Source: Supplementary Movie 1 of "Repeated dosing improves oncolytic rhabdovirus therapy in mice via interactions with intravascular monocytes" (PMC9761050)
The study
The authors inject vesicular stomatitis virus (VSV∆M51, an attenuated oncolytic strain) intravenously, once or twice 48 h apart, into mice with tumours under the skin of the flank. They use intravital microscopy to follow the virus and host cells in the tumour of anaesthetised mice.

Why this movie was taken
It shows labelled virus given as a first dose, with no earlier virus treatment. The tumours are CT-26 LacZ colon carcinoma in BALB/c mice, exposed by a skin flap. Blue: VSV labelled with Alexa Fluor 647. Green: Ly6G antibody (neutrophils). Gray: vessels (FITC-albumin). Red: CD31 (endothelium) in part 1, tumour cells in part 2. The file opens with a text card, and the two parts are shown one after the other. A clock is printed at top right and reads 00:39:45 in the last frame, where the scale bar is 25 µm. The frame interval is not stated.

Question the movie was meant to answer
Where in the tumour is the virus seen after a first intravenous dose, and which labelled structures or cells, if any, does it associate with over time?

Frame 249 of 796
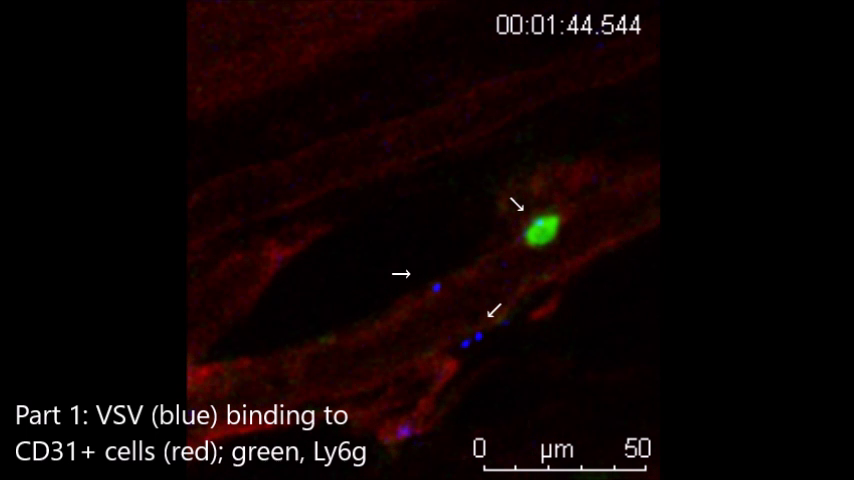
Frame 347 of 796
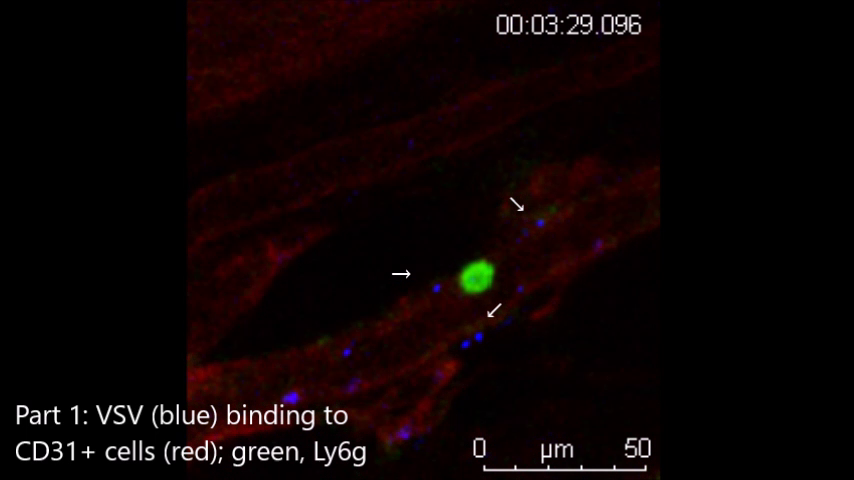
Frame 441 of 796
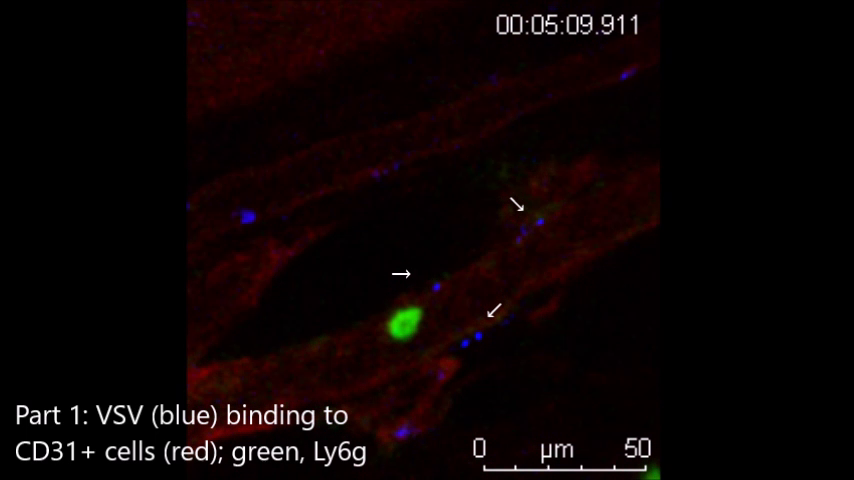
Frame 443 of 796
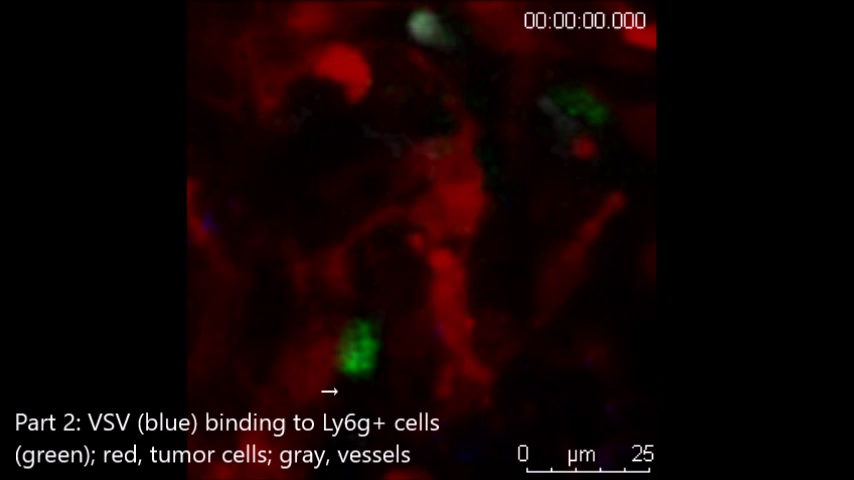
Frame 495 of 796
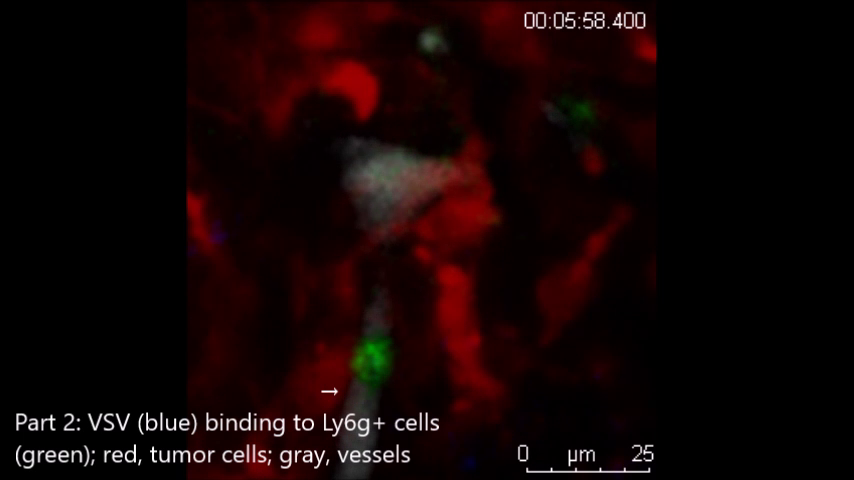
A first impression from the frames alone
A crawling neutrophil passes over wall-held VSV deposits and leaves them in place. Seen: the Ly6G-positive cell overlaps the upper site around frames 240–284 and the middle site around 372–394. Both spots reappear behind it at the same place with similar brightness. A dimmer spot beside the upper site also overlaps the cell at 262–284 and is still at about the same place at 347, so even the faint signal inside the cell's outline looks wall-held rather than picked up. Known: neutrophils readily engulf opsonised particles. Inference: the virus may be internalised by endothelium, lie on its outer face, be bound too tightly, or carry too little opsonin. This contrasts with the part 2 neutrophil, which does keep virus.

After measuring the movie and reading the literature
Crawling neutrophil passes vessel-wall virus without visibly removing it
In one mouse tumour vessel, one crawling neutrophil overlapped two bright virus spots at the wall for about 58 and 39 seconds and moved on without visibly taking either, although the movie cannot show whether the cell actually touched the virus.

First, what could not be tested: whether the neutrophil touched the virus at the same depth, whether the virus was on the blood side of the wall, and whether the event repeats. It is one cell, two bright deposits, one vessel.

After a first intravenous dose, labelled VSV sits as small spots along a CD31-marked tumour vessel. A Ly6G-positive neutrophil crawls along the upper wall, and its image overlaps two of them, for about 58 s and 39 s. Both of the two remain, within about a quarter of a micrometre of their starting place relative to uncovered wall spots. Both fade, as do spots the cell never reached; step fits show no loss at either crossing. The cell shows no clear new cargo: its blue peak is 5.5 against 4.1 before, where a test spot of 5% of the upper deposit would read 11.6. That bound assumes compact cargo at a fixed place in the cell.

Several measurements lean the other way. Against controls both sites fall by about 5%, and ring photometry fades slightly more at the crossed sites (28% and 23%) than at uncovered ones (19% and 22%). Of two faint satellites beside the upper site, one is unchanged and one about halves in the windows that include its coverage; an uncovered faint spot lost 26-29%. Small pickup or dispersal is therefore possible.

Why virus stays is inference. The spots lie outside the CD31 ridge, by about 3 µm for the lower pair but only 0.9 µm for the crossed two. I favour virus inside or beneath endothelium. But overlap is only 1.0-1.5 µm at the cell's edge with no depth information, so absence of contact is a serious rival. Firm binding and low opsonisation are untested.

The contrast with part 2 is weak: one other cell, virus beside or on it in sampled frames, with an intermittent automated signal. Three other movies gave no clean second crossing.

The paper's Fig. 2, text, scheme and supplementary legends report endothelial and neutrophil binding separately, not this encounter. Nearest opened work: PLGA clusters beside tumour endothelium. Opposite outcomes: neutrophils going to endothelium-held E. coli and taking adenovirus from Kupffer cells. The literature search was small.

Verdict: the observation holds for two of two bright deposits; failure to clear accessible virus is not established.

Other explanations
1. Different depths, no contact (about 25%, compatible with the observation). For: one 2D view, overlap of only 1.0-1.5 µm at the edge, no z information for this movie in Methods. Against: the cell follows the same wall throughout; this does not settle depth.
2. Small pickup or dispersal (about 10% for a meaningful share of the bright spots; about 35% for dim2). For: dim2 halves in the windows that include its coverage, more than uncovered low3 fades; both bright sites drop about 5% against controls; ring fading is greater at the crossed sites. Against: step fits show no loss and no co-moving blue at the 5-10% level.
3. Label or virus trapped in perivascular matrix or a pericyte, not bound to endothelium (about 25%, overlaps the main account). For: position outside CD31 and PLGA precedent. Against: no marker tests it.
4. Bleed-through or display artefact (under 3%): the codec mesh under the green cell is faint and the spots exist before and after coverage.
5. Neutrophils generally cannot hold virus: disfavoured by 1 of 1 followed cell in part 2, which has virus beside or on it. Against that control: the automated part 2 signal was intermittent, near zero around frames 655-690, so continuous carriage was not shown.

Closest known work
Nearest: PMC10674452 (opened at passages). 4T1 tumours: PLGA particles form clusters along the vessel wall, outside but close to CD31 cells, some in pericytes, with no direct neutrophil involvement seen in forming them; neutrophils did take up PLGA. Same: wall-side clusters beside CD31, neutrophils able to carry particles. Differs: synthetic particles; no crossing of a cluster in the passages read. Left as new: one neutrophil overlapping two fixed VSV deposits that remain.
PMC8089477 (opened at passages): lung neutrophils migrate to endothelium-held E. coli and appear to bind or ingest it. Opposite outcome.
PMC9313019 (opened at passages): neutrophils take up adenovirus associated with Kupffer-cell membranes but were not seen to capture floating virus. Opposite outcome from another host cell.
PMC9761050 (source, opened): endothelial and neutrophil binding reported separately.
PMC8485030 and PMC7570176: abstract openings only.

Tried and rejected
Step loss at each crossing: not found in 2 of 2 bright sites, sensitivity about 10%. Co-moving compact cargo: not found, injection test sensitive to 5-10%. Total blue in the cell outline with bright spots masked rises over the upper site and returns towards baseline, as expected from the satellites beneath. Neutrophil pausing on virus: no clear arrest at the upper site; the cell speeds up to about 5 px per kept frame between sites and slows before and on the middle one; one cell, not pursued. Losses at frames 229, 235 and 367 come from motion distortion. Clean replicate crossing in Movie 2: not found. Withdrawn on rechecking: the statement that dim2 fades before it is covered, because the window used (241-283) includes covered frames.

